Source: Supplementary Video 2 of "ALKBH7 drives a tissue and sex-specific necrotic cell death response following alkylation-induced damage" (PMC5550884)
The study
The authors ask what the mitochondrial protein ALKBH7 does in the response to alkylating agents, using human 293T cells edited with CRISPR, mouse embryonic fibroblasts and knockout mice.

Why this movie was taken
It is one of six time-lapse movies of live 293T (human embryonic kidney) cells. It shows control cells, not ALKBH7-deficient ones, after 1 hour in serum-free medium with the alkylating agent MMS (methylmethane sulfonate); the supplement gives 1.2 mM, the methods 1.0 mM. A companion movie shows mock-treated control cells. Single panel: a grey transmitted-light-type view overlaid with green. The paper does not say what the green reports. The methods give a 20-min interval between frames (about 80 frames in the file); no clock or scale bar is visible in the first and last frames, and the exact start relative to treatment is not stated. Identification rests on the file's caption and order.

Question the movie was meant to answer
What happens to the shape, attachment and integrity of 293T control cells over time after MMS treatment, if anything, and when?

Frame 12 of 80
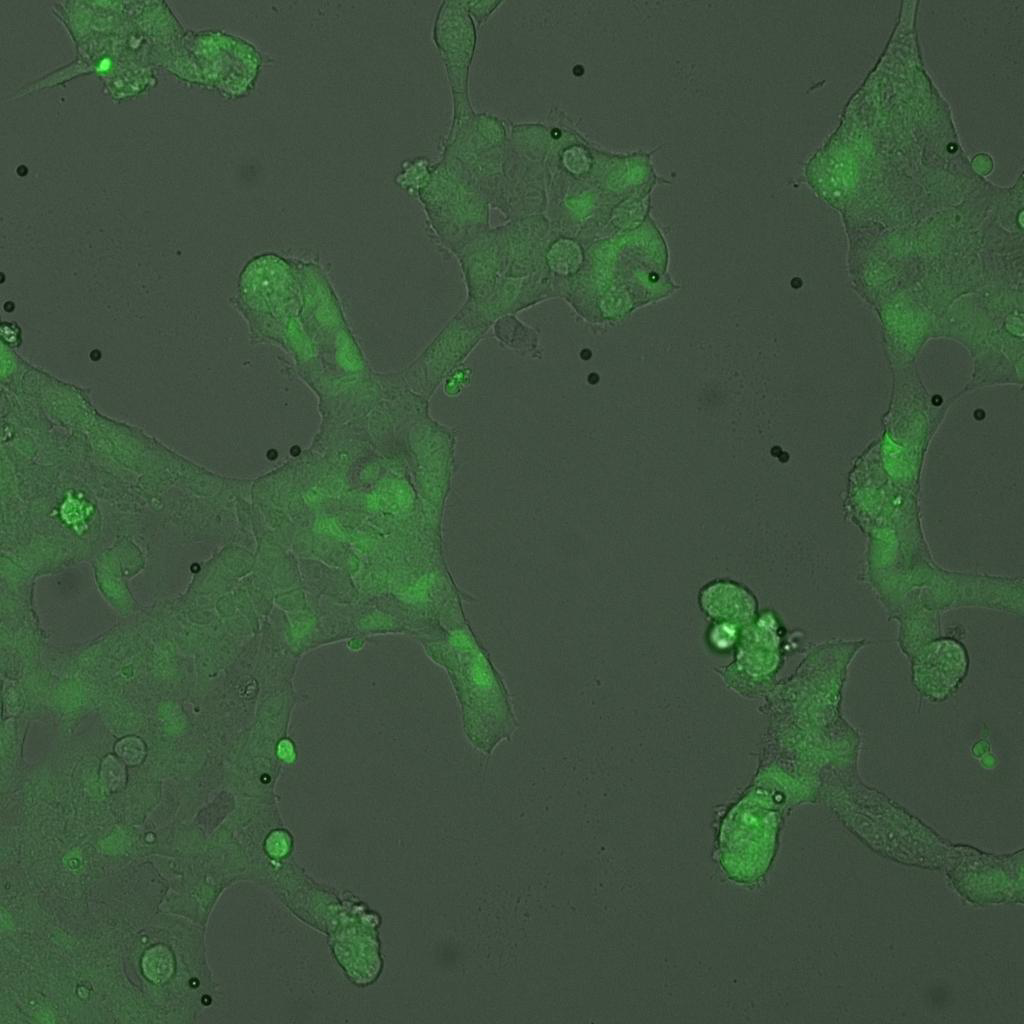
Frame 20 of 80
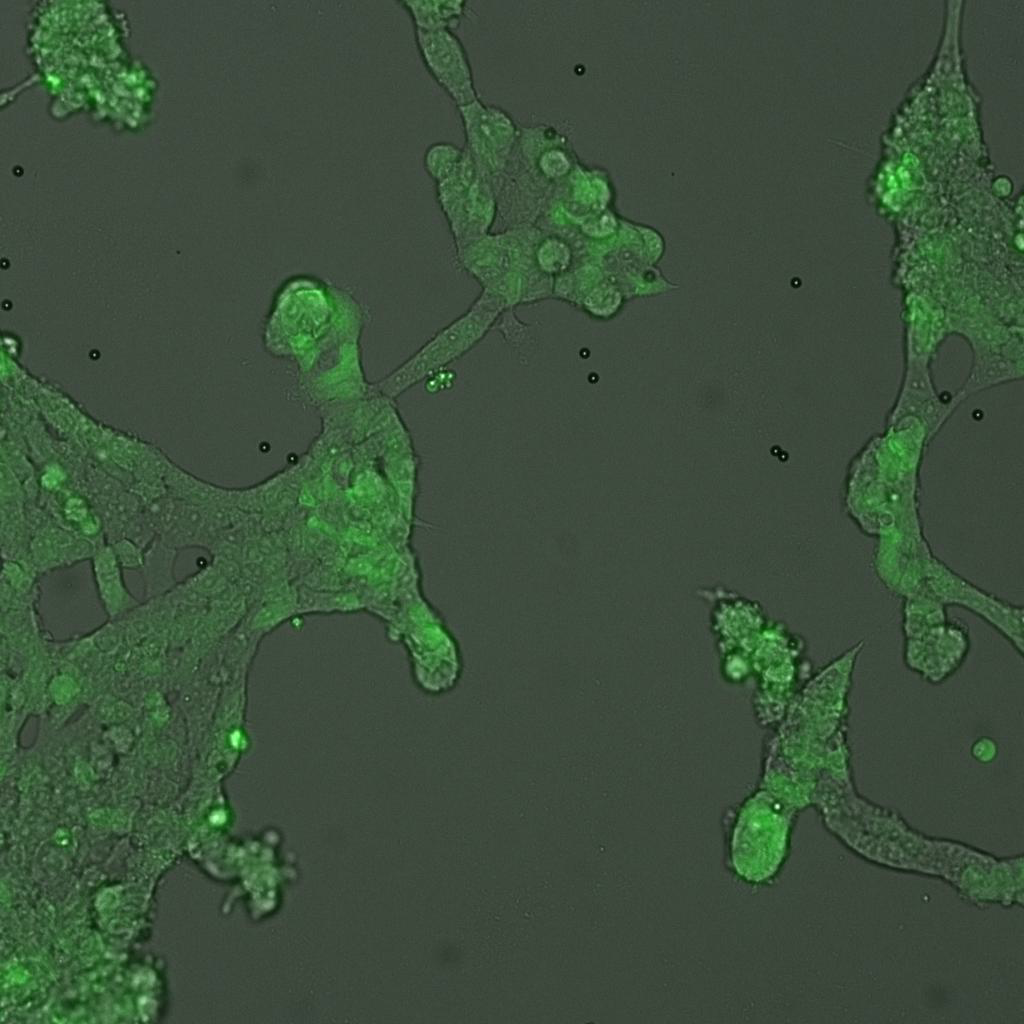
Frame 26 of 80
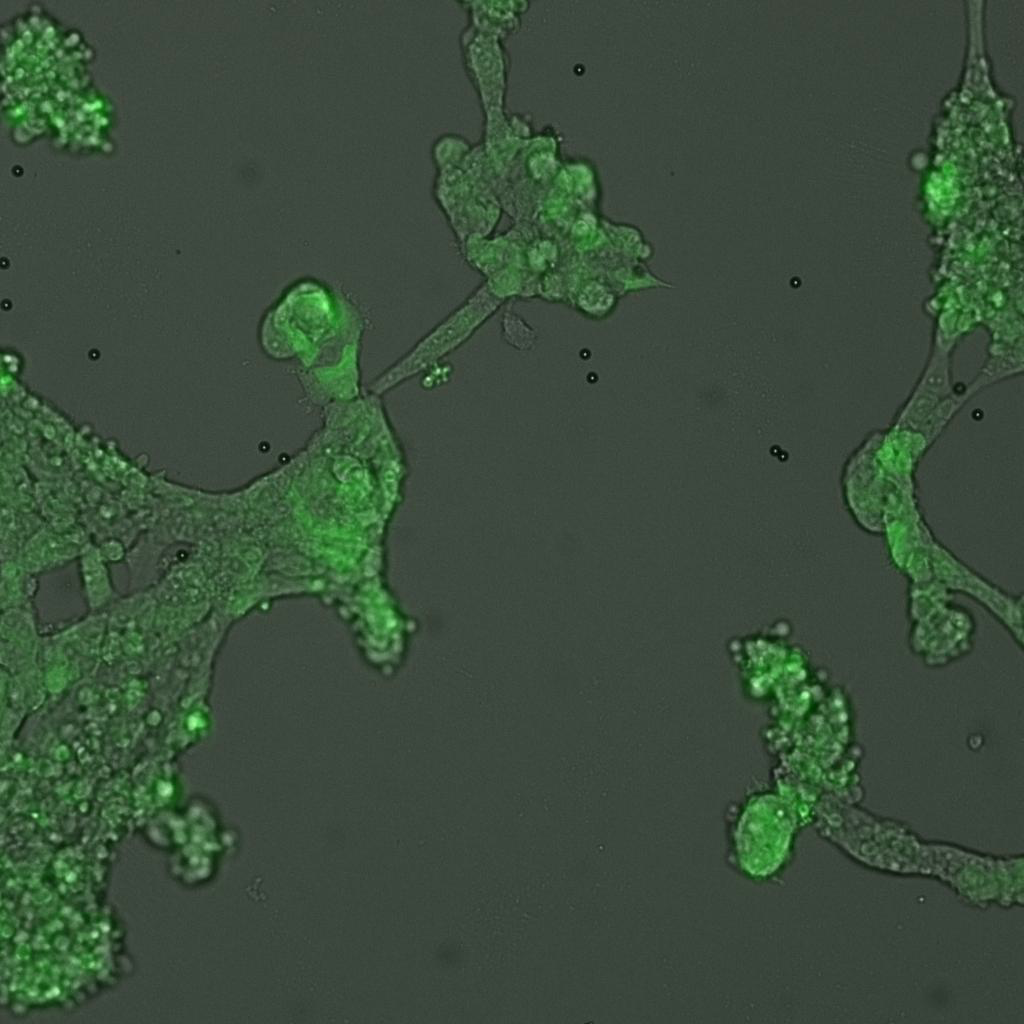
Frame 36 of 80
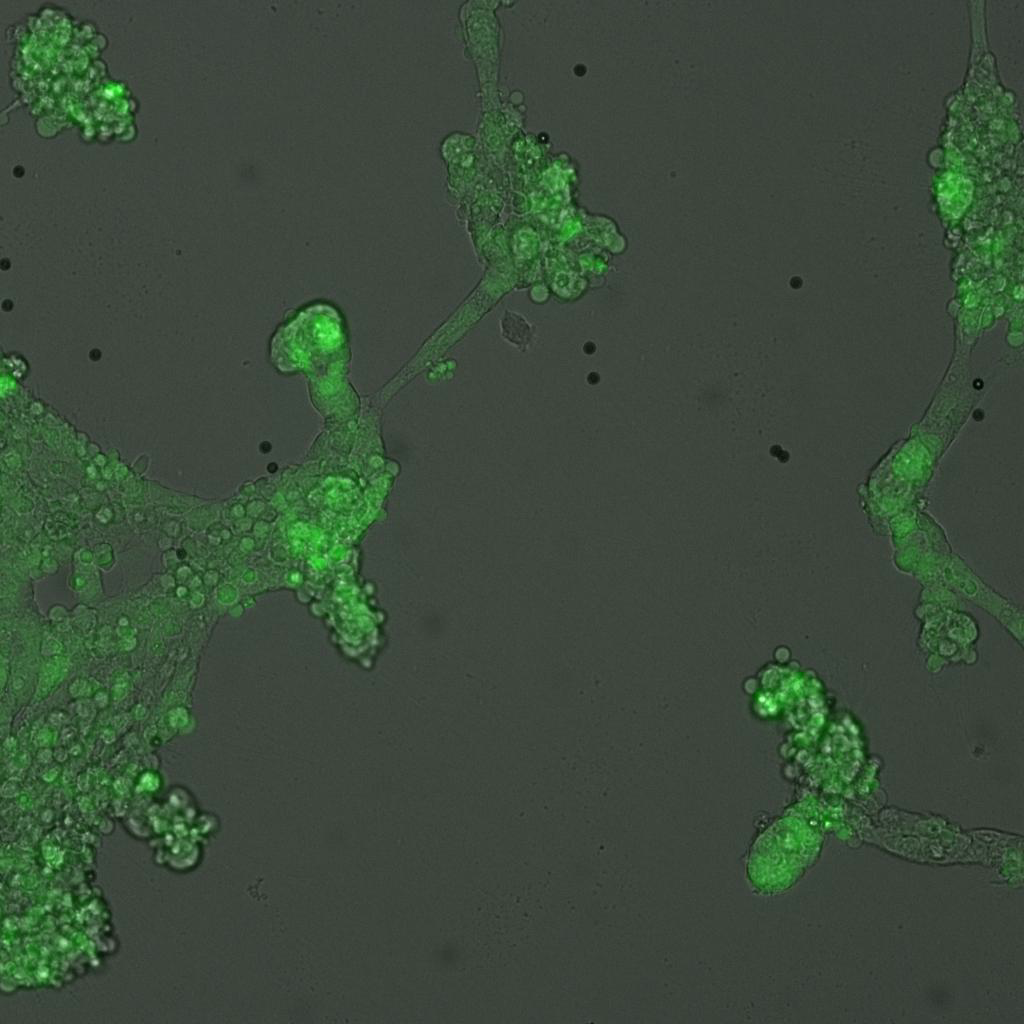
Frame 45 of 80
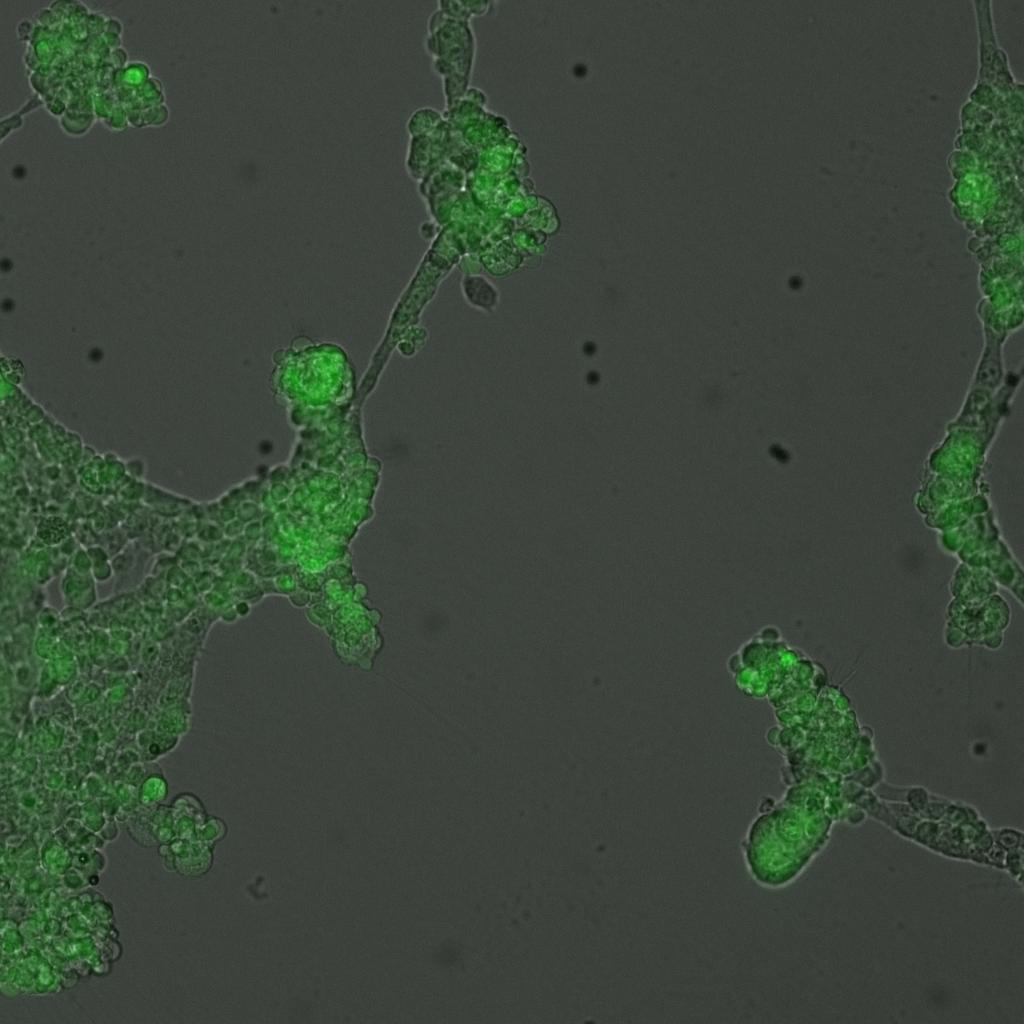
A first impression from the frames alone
Islands seem to fail on separate clocks, while cells within one small island fail nearly together. Seen: the upper-left island becomes knobbly around frames 12-19, the right sheet around 16-20, the lower-right island's body around 20-25, the central junction around 26-30, the upper island around 28-36 and the projection head around 37-48. Within a small island the change takes only a few frames, but onset differs between islands by many hours in the same dish and drug. Inference: the time of failure may be set at group level, by shared metabolites or junctional coupling, common clonal origin, density or adhesion, rather than by independent single-cell damage. The background does not predict this. Sampling is coarse and focus shifts affect the apparent onset.

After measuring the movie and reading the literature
Connected cells bleb hours apart after MMS
After a DNA-damaging drug, patches of connected human kidney cells often began to bleb many hours apart (in 6 of the 8 connected groups with at least four scored patches, over three movies), so joined cells usually did not share one clock, although groups did differ from each other in two of the three movies.

The tests that would settle this were not run: per-cell scoring with density and edge position controlled, lineage or colour marking, and junction block. The cause is therefore untested; what follows is timing.

Human 293T cells given MMS change from flat sheets to masses of blebs. The first reader said each island does this on its own clock while cells within a small island fail nearly together.

The wide spread of timing is real. I tracked 40 patches, viewed them in shuffled rows and scored 38. The middle half began between frames 21 and 34, about four hours; the extremes were frame 14 and later than 61. Early and late regions sit in the same frames, so focus jumps cannot be the whole cause.

The idea of a shared clock mostly fails. Several of the named islands are joined to one sheet. Over three dying movies, 6 of the 8 connected groups with at least four scored patches span 19 or more frames; two are tight, at four frames each. In the lower-right group a tip fails at frames 14-15 and a bulb only at about 68.

Some evidence goes the reader's way. Groups differ in Videos 3 and 5 (p<0.001 and p=0.018). In the main movie the group effect is weak (p=0.32; on ranks 0.065), yet at 130-400 pixels patches in different groups differ more than patches in the same group. A group or position effect is therefore not excluded.

Neighbours look alike in the main movie: at least 17 of 33 close pairs began within two frames, and shuffling within groups breaks the likeness. This did not repeat in either other movie, and the closest tiles overlap, which inflates it. The left sheet's trend from lower left is weaker by an automatic measure that agrees only moderately with my eye. Mock and ALKBH7-deficient sheets did not bleb progressively in the frames viewed, but were not scored patch by patch.

The likeliest account, at about even odds, is that cells differ in their own or inherited state, as sister cells do under cisplatin (PMC6299096). Position or density, a group clock and spread between neighbours, known for ferroptosis, remain open. The passages and Figure 1 of the paper give necrosis and bulk survival only. This is a modest descriptive finding of a known kind.

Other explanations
(a) A clock shared by a connected group (coupling, shared metabolites), about 13%. For: group differences in 2 of 3 movies, larger differences between than within groups at 130-400 px in the main movie, two tight groups (Video 3 D, Video 5 A). Against: 6 of 8 groups span 19+ frames; main group effect p=0.32 (ranks 0.065).
(b) Position in the well, density, thickness or adhesion, about 18%. For: group differences and the left-sheet trend could both come from position. Against: no distance-time relation over the whole main field (rho -0.03), though Video 3 has one (rho 0.22, p=0.004) and Video 5 is borderline (0.16, p=0.054). Density and edge distance not measured.
(c) Spread of death between neighbours, about 13%. For: left-sheet trend and similarity in the main movie. Against: several foci, a late patch (42) next to patches at 23 and 30, the bulb joined to failed tissue for more than 40 frames, 0 of 2 repeats. Known for ferroptosis; nothing here shows this death is ferroptosis.
(d) Focus, tile overlap or scorer bias as the main cause of the pattern, about 6%. For: focus jumps, moderate automatic agreement. Against: early and late regions visible in single frames.

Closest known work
Nearest: PMC6299096 (opened at passages): sister and cousin death times correlate under cisplatin, not explained by proximity. Same: DNA-damaging drug, variable death times, related cells alike. Differs: apoptosis, HCT116, lineage tracked. Left as new: only a description of uneven, grouped bleb timing in MMS-treated 293T cells, without lineage.
PMC11947162 (opened at passages): ferroptosis spreads to contacting neighbours. Same: local clustering of lytic death. Differs: optogenetic trigger, mechanism shown.
PMC11639682 (opened at passages): ferroptotic waves at constant 5.5 um/min, crossing gaps of 35-118 um. Differs: here patchy and multi-focal, no constant speed, no scale bar.
PMC3889832 (opened at passages): MMS/MNNG necrosis with NAD and ATP loss, measured in bulk; no spatial timing in those passages.
PMC7442491 (search abstract only): ALKBH7 and glyoxal metabolism.

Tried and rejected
Automatic components as islands: break at thin bridges, so groups drawn by eye. Texture onset: rough check only. A single death wave: several foci and a late patch next to early ones. Green brightness as predictor: none. My earlier wording that group control is 'not supported' was too strong, given group differences in Videos 3 and 5 and the matched-distance pairs. Limits: one scorer who had seen the movie; 9 of 92 patches unscorable (2 main, 7 others); some tracks slipped off thin strands; groups may join outside the frame; spatial points not independent, so p values are optimistic.

